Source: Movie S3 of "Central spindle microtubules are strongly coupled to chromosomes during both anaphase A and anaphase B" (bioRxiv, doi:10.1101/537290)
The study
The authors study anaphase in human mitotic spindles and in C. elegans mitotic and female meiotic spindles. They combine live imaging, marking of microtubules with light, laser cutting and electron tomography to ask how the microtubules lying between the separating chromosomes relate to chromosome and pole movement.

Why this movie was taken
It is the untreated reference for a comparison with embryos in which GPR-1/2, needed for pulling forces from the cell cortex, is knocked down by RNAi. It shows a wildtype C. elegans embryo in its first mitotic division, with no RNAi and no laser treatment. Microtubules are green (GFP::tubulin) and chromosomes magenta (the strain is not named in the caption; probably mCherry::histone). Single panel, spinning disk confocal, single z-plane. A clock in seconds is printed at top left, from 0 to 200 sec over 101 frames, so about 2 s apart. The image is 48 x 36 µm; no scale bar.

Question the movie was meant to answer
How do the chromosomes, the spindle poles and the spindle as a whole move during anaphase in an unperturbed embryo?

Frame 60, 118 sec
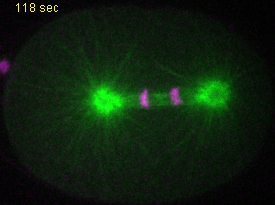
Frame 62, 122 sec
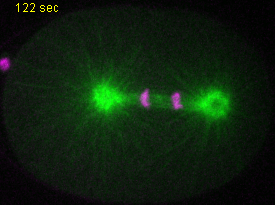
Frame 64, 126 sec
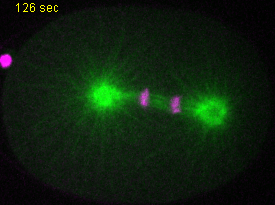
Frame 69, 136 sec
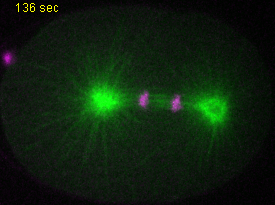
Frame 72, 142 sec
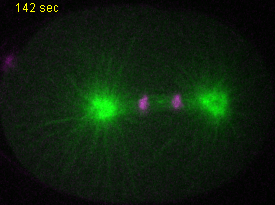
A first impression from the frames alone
Anaphase has two phases: the posterior half drives it first, then stands still while the anterior half makes nearly all later separation. Seen: from about 118 sec the posterior centrosome and posterior chromosome sheet keep almost the same axial position to 200 sec, apart from a back-and-forth of about 0.5 µm at 122-134 sec. The anterior centrosome and anterior sheet move more than 1 µm anteriorly. The same handover shows sideways: the posterior pole leads the swings at 98-126 sec, the anterior pole at 130-136 and 142-148 sec. The partial anterior return of the spindle midpoint is therefore one-sided elongation, not backward travel of the whole spindle. Known: posterior cortical pull is normally the stronger in this embryo. Inference: posterior pull may fade or be balanced by proximity to the posterior cortex while anterior pull persists or rises. Alternatively, a late midzone push could move only the freer half.

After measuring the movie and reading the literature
Spindle shifts back, mimicking one-sided late elongation
In this one worm embryo the rear spindle pole makes most of the early net movement and the front pole nearly all of the later net movement, but this can be described as a lengthening spindle that is carried rearward and then drifts part of the way back, without showing that one half switches off.

No repeat embryo, 3D track or late cut is available, so the cause of this pattern is untested and the pattern itself is n=1.

The first reader noticed that, late in the first division, the rear half of the spindle seems to stop while the front half keeps moving. I tracked both poles and both chromosome sheets in all 101 frames. The net result holds in this embryo. From 28 to 118 s the posterior pole gains 2.89 µm and the anterior 0.08 µm; from 118 to 198 s the anterior moves 1.54 µm outward and the posterior 0.17 µm. The histone sheets agree. Embryo drift over the later period is -0.01 µm, and a second pole estimator agrees. The anterior track does change slope at 118 s, as the reader said.

Three details need correction. First, the posterior pole advances 0.62 µm to 160 s, then retreats 0.45 µm. After 160 s both poles and both sheets move anteriorly, so the midpoint's return does include backward travel of the whole spindle. Second, early on the anterior pole is carried posteriorly by 0.58 µm. Third, the sideways handover exists in amplitude, over two half-swings; timing lags are close to the frame interval and mostly in the opposite order.

Lengthening plus a shift describes this as well or better. Half-length does not slow at 118 s (0.81 then 1.17 µm/min); it slows at about 156 s. What changes near 118 s is the midpoint, which turns from +1.34 to -0.65 µm/min. The poles share fast axial motion (r = 0.78). A late loss of posterior excess pull would explain it, but that is inference, and kinematics cannot exclude a true handover of force. A late midzone push fits poorly, because the posterior half retreats while elongation is slow.

The gpr-1/2 RNAi embryo does not settle the cause: after drift correction its midpoint still moves, anteriorly and then posteriorly, the reverse of wildtype (n=1). In S6 both poles rush out after early cuts, so both are pulled early.

The source paper's Figure 4B measures from the spindle centre and shows one averaged pole curve, which hides midpoint motion. The nearest paper, PMC12621997, already plots the two poles separately in 16 control embryos and links posterior migration to GPR-1/2; others do similar. I could not view their curves, which may already show the late return. This is a modest instance of known asymmetric spindle positioning, of low interest unless repeated.

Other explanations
1. Change in force balance in which posterior pull fades while anterior pull persists (about 25%). Not fully separable from the favoured description. For: net displacements, anterior break at 118 s, swing amplitude passing to the anterior pole. Against: half-length does not slow at 118 s; the posterior still advances 0.62 µm to 160 s, then reverses together with the anterior; swing timing does not show the claimed lead. Needed test: late cuts at each pole, not available.
2. Late midzone push moving the freer half (about 5%). Against: posterior pole and sheet retreat after 160 s while elongation is slow. Needed test: late midzone cut, not available.
3. Embryo drift or rotation (under 3% for most of the effect): drift at 118-198 s is -0.01 µm. Out-of-plane tilt untested; the polar body changes brightness, so focus or rotation changes are possible.
4. Pole-centre error as the posterior centrosome opens and flattens (under 3%): two estimators agree within about 0.2 µm for 118-198 s (0.28 µm at most in sub-intervals) and the sheets agree.

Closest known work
Nearest: PMC12621997 (opened by passages) plots each pole's position from anterior to posterior cortex during anaphase (control n=16; par-2, par-3, gpr-1/2 RNAi), and reports posterior migration lost when pulling is symmetrised or reduced. Same measurement; the passages do not state a late anterior return.
PMC3998942 (opened): Figure 1B tracks each centrosome in a wildtype embryo from anaphase onset; late posterior flattening disturbs tracking.
PMC5552355 (opened by passages): averaged axial tracks of both centrosomes and midpoint; posterior displacement lost in gpr-1/2 RNAi; rocking lasts about 100 s.
PMC6214656 (opened by passages): pole peak velocities after midzone cuts at anaphase onset.
PMC11376571 (opened by passages): spindle length only, late anaphase taken as 112-120 s.
PMC13712525 (opened by passages): posterior-biased pulling and earlier posterior centrosome fragmentation.
Left as possibly new: the late partial anterior return with amplitude handover, n=1. Their figures could not be viewed, so printed curves may already show it.

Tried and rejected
Whole-outline threshold and ellipse fit for drift: captured by the asters, replaced by border arcs. Drift, in-plane tilt and centroid choice as main causes: rejected. Posterior swing leading in time at 98-126 s: not found. My earlier use of S4 as support for a GPR-1/2-dependent excursion: withdrawn after drift correction, because S4's midpoint also moves. My earlier 'smooth elongation without a break': narrowed to no slowing at 118 s, since there is a break at 156 s. Searches gave no text stating a late anterior handover; one paper was unavailable and searches ran out.

